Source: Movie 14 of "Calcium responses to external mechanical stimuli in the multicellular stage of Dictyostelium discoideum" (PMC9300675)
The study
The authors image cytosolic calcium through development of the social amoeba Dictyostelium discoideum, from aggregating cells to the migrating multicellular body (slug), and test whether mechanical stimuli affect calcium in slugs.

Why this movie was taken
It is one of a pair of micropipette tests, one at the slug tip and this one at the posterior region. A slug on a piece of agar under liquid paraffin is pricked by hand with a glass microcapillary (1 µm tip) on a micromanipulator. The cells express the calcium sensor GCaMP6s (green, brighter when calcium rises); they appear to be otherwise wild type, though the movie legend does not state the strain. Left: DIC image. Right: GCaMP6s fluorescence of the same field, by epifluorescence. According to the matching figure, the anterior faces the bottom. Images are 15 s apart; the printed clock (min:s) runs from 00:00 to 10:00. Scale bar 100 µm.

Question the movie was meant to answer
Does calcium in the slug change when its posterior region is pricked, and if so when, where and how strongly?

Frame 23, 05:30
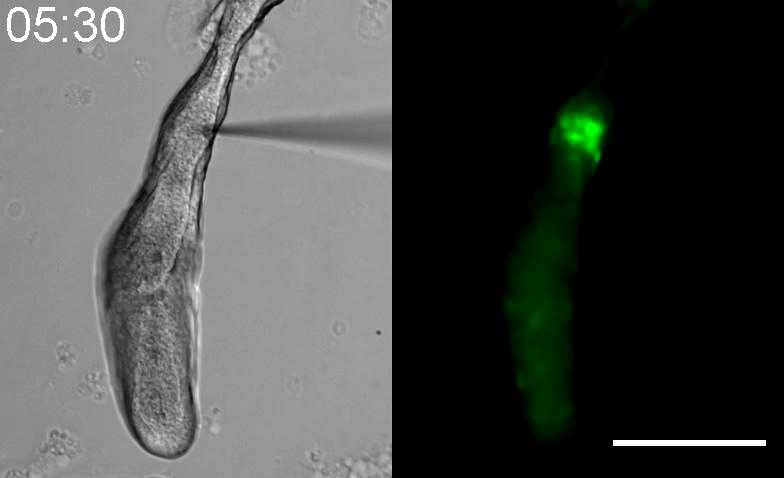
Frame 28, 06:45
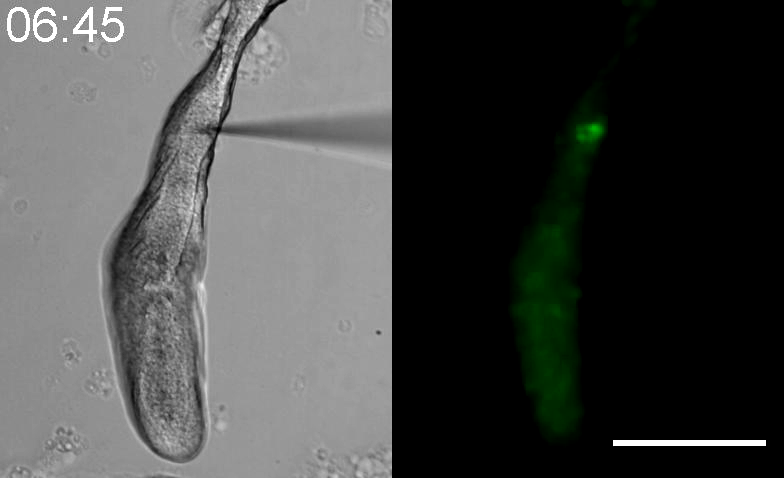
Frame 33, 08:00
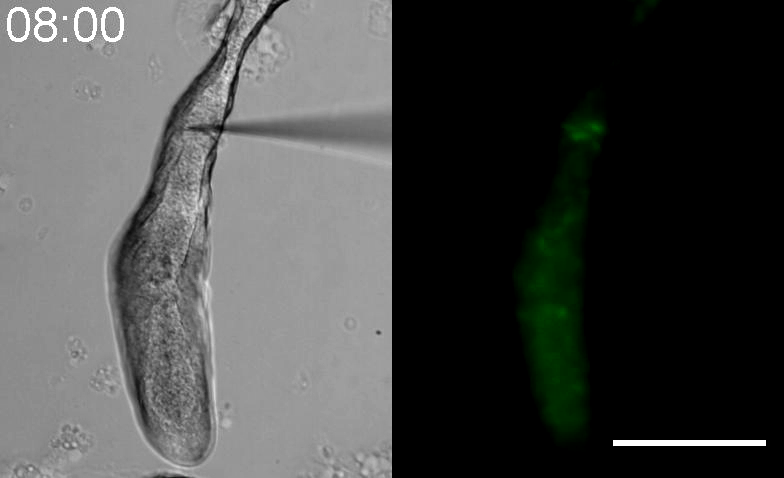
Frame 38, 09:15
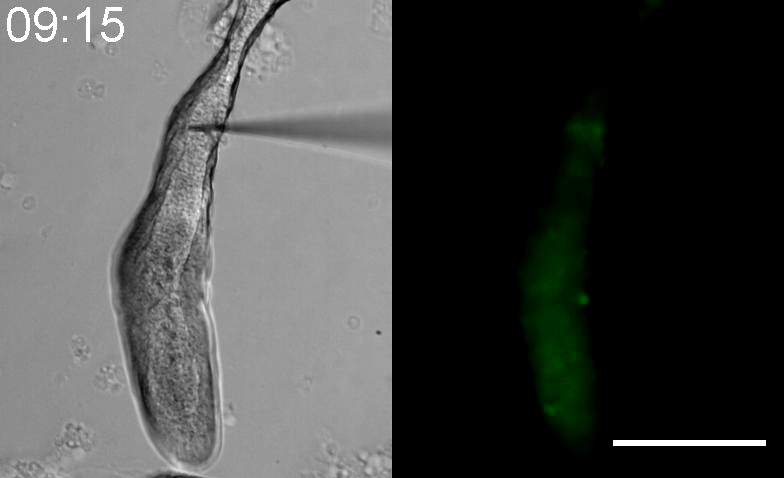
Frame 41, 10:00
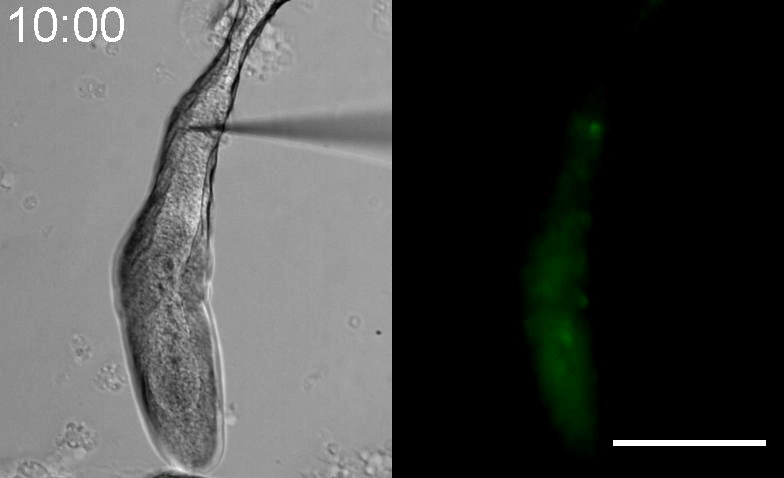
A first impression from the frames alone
Second calcium rise about three minutes after the prick, in a capillary that is not visibly pushed further. Seen: the residual focus fades to 07:30, a weak band forms along the capillary by 08:00, GCaMP6s peaks at 08:15, and by 08:30 to 08:45 it resolves into cell clusters near the entry flank and near the capillary end with dimmer tissue between. The shaft does not advance. Inference: clusters at both ends would fit a small tilt, or the drifting agar pressing the slug onto the capillary. Other candidates are renewed tearing, excitability returning after a refractory period, or coincidence with a slow intrinsic rhythm, since scattered activity also rose around 04:15 to 04:45, roughly four minutes earlier. If no new force acted, wounded slug tissue would be able to fire a delayed second response, which the background does not describe.

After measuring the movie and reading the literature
Pricked slug shows a second local calcium rise
In the one slug filmed with a glass needle left in its tail, cells touching the needle raised their calcium a second time about three minutes after the prick; the cause was not tested, but the agar under the slug was still sliding against the needle.

What caused this event was not tested and cannot be from this file: tip height, membrane tears and force were not recorded. The one comparable movie does not repeat it. The claim is therefore about one event in one slug.

What is seen: the tail was pricked between 05:00 and 05:15 and the capillary stayed in. Calcium rose through the tail, peaked at 05:45 and faded to a small focus by 07:30. Then cells along the glass brightened again, doubling in one frame (34 to 71) at 08:15 and fading over the next minute or so. Same-size patches away from the prick never rose by more than a quarter as much in one frame, and the body stayed flat. The rise covered about 380 square micrometres.

The first reader's premise that the capillary was not visibly pushed further holds for the outside shaft, within a coarse limit. It does not establish that no new force acted. The agar was sliding toward the capillary by 0.6-0.9 micrometres per frame, and tissue at the puncture lagged behind it. The pipette enters obliquely from above, so height changes would be hard to see.

The evidence against a simple mechanical trigger is also real. The sliding was smooth and slowing, with no step at the rise. The visible track inside the slug moved inward just before the rise, but such episodes were followed by a rise in only 1 of 3. In the tip-prick movie nearby agar debris barely moved, yet the slug itself shifted 9-16 micrometres around the held pipette without a second rise. Slow strain alone is thus not enough. An earlier link I made between sample sliding and pre-prick activity is weak, since puncta were already up beforehand.

I still rank renewed disturbance at the puncture first, at about 0.5: slug calcium is known to respond to force, and the puncture was demonstrably not held still. Delayed rupture or leakage of wounded cells is about 0.22, re-excitation without new force about 0.2, coincidence about 0.06.

The paper does not report the event. If zero is 05:00, its plotted trace stops one frame before the second peak. Single-cell needle work shows transient calcium after cuts, so a repeat response at a disturbed puncture would be an ordinary extension. A drift-free hold with tracked tip height and impermeant dye, in many slugs, would decide.

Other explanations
1) Delayed rupture, death or leakage in already wounded cells without added strain: about 0.22. For: clusters at entry and inner end, a small blob outside the entry from about f30. Against: recovery in 1-2 min; no dye; 0 of 1 comparable movies repeats it.
2) Re-excitation after a refractory period with no new force: about 0.2. For: no drift step at the rise, 150 s between peaks. Against: one event gives no period; absent in Movie 13; force was not constant; only cells near the capillary re-fired.
3) Coincidence with spontaneous activity or a slow rhythm: about 0.06. For: puncta (14-20 at f16-f21) and body mean (15.2 at f12 to 17.5 at f19) rose before the prick. I earlier credited this to sample sliding, but puncta were already 14-16 at f13-f15, before the main slide at f16, so that link is weak. Against: the rise sits exactly along the capillary, and the source finds slug bursts irregular.
4) Imaging artefact: about 0.02. Body mean flat, many pixels, decay over several frames.

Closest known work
Nearest: PMC9300675 (opened, source). Same preparation; force and pricking each trigger a slug calcium burst. Left as new: one small second rise along a held capillary, outside the plotted window.
PMC4197445 (opened, passages): single Dictyostelium cells cut with a microneedle show an immediate transient Ca2+ rise; actin responds in the same way to each repeated cut. Differs: single cells, new cuts.
PMC7226253 (opened, passages): laser wounds let in Ca2+ and close in about 8 s; no delayed second rise in the passages read.
PMC6409003 (opened, passages): calcium oscillations near wounds in corneal endothelium; different tissue.
PMC8415421 (opened, passages): shear flow activates an excitable network in Dictyostelium; not slug calcium.
PMC13206805 and PMC4980486 (abstracts only): repeated transients in wound macrophages; waves after mechanical injury in wing discs.

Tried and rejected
Duplicate frames, flicker, whole-image brightening: rejected. Shaft advance by taper: not seen; a shift under about 6 px or in z would be missed. Camera speck as drift reference: fixed dust, not used. Registration of left debris to f22 failed from f34; frame-to-frame steps used. Sharpness dips (f30, f32, f39) do not follow track darkness. Track change as a specific trigger: 1 of 3 episodes, no longer used as main support. Sample sliding as the cause of the 04:15-04:45 activity: weak, puncta already up at f13-f15. Movie 13: a diffuse +7 band near f45 lies mid-slug, not at the pipette. The tracked pipette-side ROI there failed before f34 because of masking; from f34 to f61 it reads 5.4-8.3 with no burst-like step, and f30-f33 rest on the block measure (local rises <=3.8) and images. The second Movie 13 debris box was inconsistent (summed steps -2.1, 1.0 px; direct -0.3, -3.4 px), so 'no drift' rests on one box. Movie 13's clock runs at 20 s per frame although its legend says 15 s. Fig. 3f normalisation not reproduced (movie 19-25x, plot about 3x), so amplitudes are display units.

